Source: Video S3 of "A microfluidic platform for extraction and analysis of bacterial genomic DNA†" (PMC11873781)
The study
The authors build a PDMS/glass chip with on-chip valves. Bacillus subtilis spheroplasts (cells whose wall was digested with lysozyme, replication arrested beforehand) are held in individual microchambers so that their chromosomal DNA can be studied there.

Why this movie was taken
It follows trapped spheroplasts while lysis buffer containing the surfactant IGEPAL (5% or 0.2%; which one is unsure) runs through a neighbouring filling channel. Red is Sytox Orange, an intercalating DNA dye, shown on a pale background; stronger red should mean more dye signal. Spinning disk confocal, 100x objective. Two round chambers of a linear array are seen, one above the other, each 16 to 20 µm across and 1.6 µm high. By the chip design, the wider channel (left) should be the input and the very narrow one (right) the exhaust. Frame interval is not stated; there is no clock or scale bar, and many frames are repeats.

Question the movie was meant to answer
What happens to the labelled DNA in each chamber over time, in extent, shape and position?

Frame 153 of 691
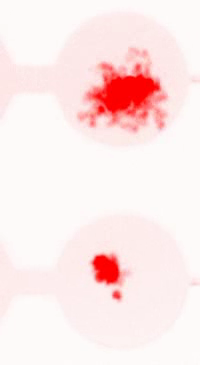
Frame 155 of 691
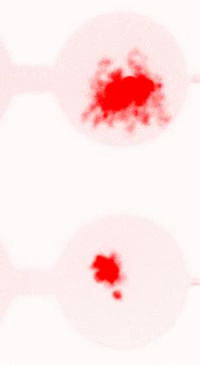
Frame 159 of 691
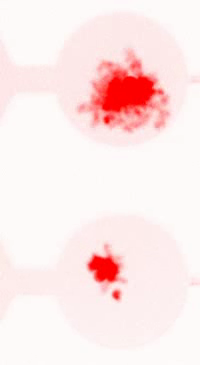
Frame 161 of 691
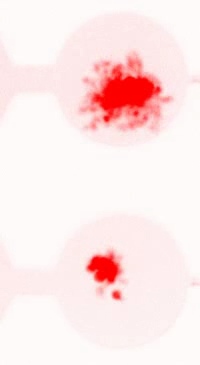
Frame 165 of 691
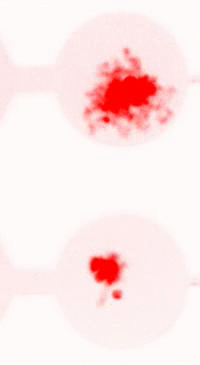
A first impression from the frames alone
A round-edged body in the upper core stays fixed for the whole movie, possibly the spheroplast ghost still holding DNA. Seen: one part of the core keeps a smooth, sharp, dome-like outline at almost the same place from 153 to 691 (clear at 159, 199, 253, 322, 398, 414, 491, 619, 660). All around it the core shrinks, changes shape and tilts, and the loops fluctuate. A thin pale arc borders it in some frames (159, 168). The dome looks roughly 2-3 µm wide if the chamber is 16-20 µm, close to the roughly 2 µm body noted before the burst. The notes treat the core as DNA that slowly unpacks and do not mention a fixed round part. Inference: a membrane or wall remnant stuck to the glass may still enclose or pin part of the chromosome, so later DNA release would be escape from a torn ghost as well as loss of proteins and supercoils. A tight nucleoprotein body stuck to the glass is the main alternative.

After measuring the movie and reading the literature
Burst bacterium leaves a fixed bright footprint
In two of three wall-stripped bacteria that burst in this movie, the spot where the cell had sat later holds a sharp-edged, dye-bright body that stays put while the surrounding DNA spreads and wriggles; what that body is made of was not tested.

The first reader's dome is real. In the upper chamber, the body that stays saturated from frame 153 onward lies 92% inside the outline of the cell before it burst. Its top edge hardly moves while a neighbouring lobe of the core shifts by several pixels. When the outline is tried at 1,793 bright positions, the original site, to within 2 pixels, is the most persistent, with an edge step in the top 0.2%. It is not permanent: its saturated area falls from about 600 onward.

The lower chamber adds two cells that burst later. In all three cells DNA is thrown to one side. In the two lower ones the old footprint loses about half its signal, then regains more than it had over tens of frames. The lower-left ends as a sharp fixed disc. The lower-right does not; it is only a steadier patch. So a bright fixed body is present in 2 of 3 cells here, and in 0 of 2 testable cells of the other usable movie, whose traps are swept by flow.

Is it a ghost? The decisive tests, a wall or membrane stain, unclipped exposure and a z-stack, cannot be run on this file. One test that could be run went against part of my earlier reading. If a shell kept DNA out, footprints should fill more slowly than places equally far from the expelled DNA. They did not: 125 vs 118, 121 vs 120, and faster in the upper cell. Filling runs from the DNA side, as simple expansion would also give. What remains is retention: later, all three footprints are brighter and steadier than matched places, although being near the core centre and clipping help produce that. The position null is weak for both lower cells.

A stuck spheroplast remnant holding DNA is my leading reading at about 45%. DNA stuck to the surface at that site is close behind; the paper shows adsorption, but with PEG. The paper's protein label shows no remnant in another cell, and Fig. 2a ends without a clear dome, though a pale unmentioned spot is visible at 8.5 s.

The paper's text and figures that I read do not report this. Residual bodies inside released nucleoids are known (PMC3179955), as are holed-wall B. subtilis ghosts (PMC5589764). New is only the live view at the old cell outline, in few cells. It matters because an extracted chromosome that looks free may still be anchored.

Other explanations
1. DNA or nucleoprotein stuck to the chamber surface at the cell's site, no shell: about 35%. For: explains fixity; Fig. S6 shows condensed DNA adsorbing, though with 20% PEG. Against: the outline match in the upper cell is unexplained unless the stuck patch was laid down by the cell.
2. Expansion back over the old site, with a dense centre that happens to lie there: about 15%. For: footprints fill at first as fast as matched points, from the DNA side. Against: sharp fixed edge in two cells.
3. Saturation plus video compression: about 5% as a full account. For: the upper body is clipped. Against: it matches the earlier cell, and unsaturated lower footprints update between frames.
Not separable: in the upper cell the footprint never emptied, so a second chromosome or unexpelled DNA taking up dye would look the same.

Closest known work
Nearest: PMC3179955 (passages opened). After lysis of antibiotic-weakened bacteria in a microgel, the spread nucleoid may surround a residual bacterial body or core, less often as wall damage rises. Same: a residual body inside released DNA. Differs: end-point images in gel. PMC5589764 (passages opened): B. subtilis ghosts with largely intact, holed wall; same species, chromosome not followed. PMC10865782 (passages opened): lambda lysis leaves shaped E. coli ghosts; DNA not followed in the passages read. PMC10710452 (passages opened): explosive lysis releases DNA; no remnant described there. PMC11873781 is the source. Left as new: live view of a fixed body at the cell's old outline after detergent lysis of a spheroplast, 2 of 3 cells.

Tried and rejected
Withdrawn: my earlier claim that the remnant briefly excludes DNA. The distance-matched test shows no slower filling, and the largest-hole test supported a hole only at first for the upper and lower-right cells (90% and 100%), never clearly for the lower-left (0-0.67 of a hole of at most 26 px), and was confounded when the lower masses joined (197, 221). Drift and repeated frames rejected as causes. Red channel gave no extra range. Fill direction does not discriminate between rivals. Repetition in s002 not found. Block-grid alignment was not tested.

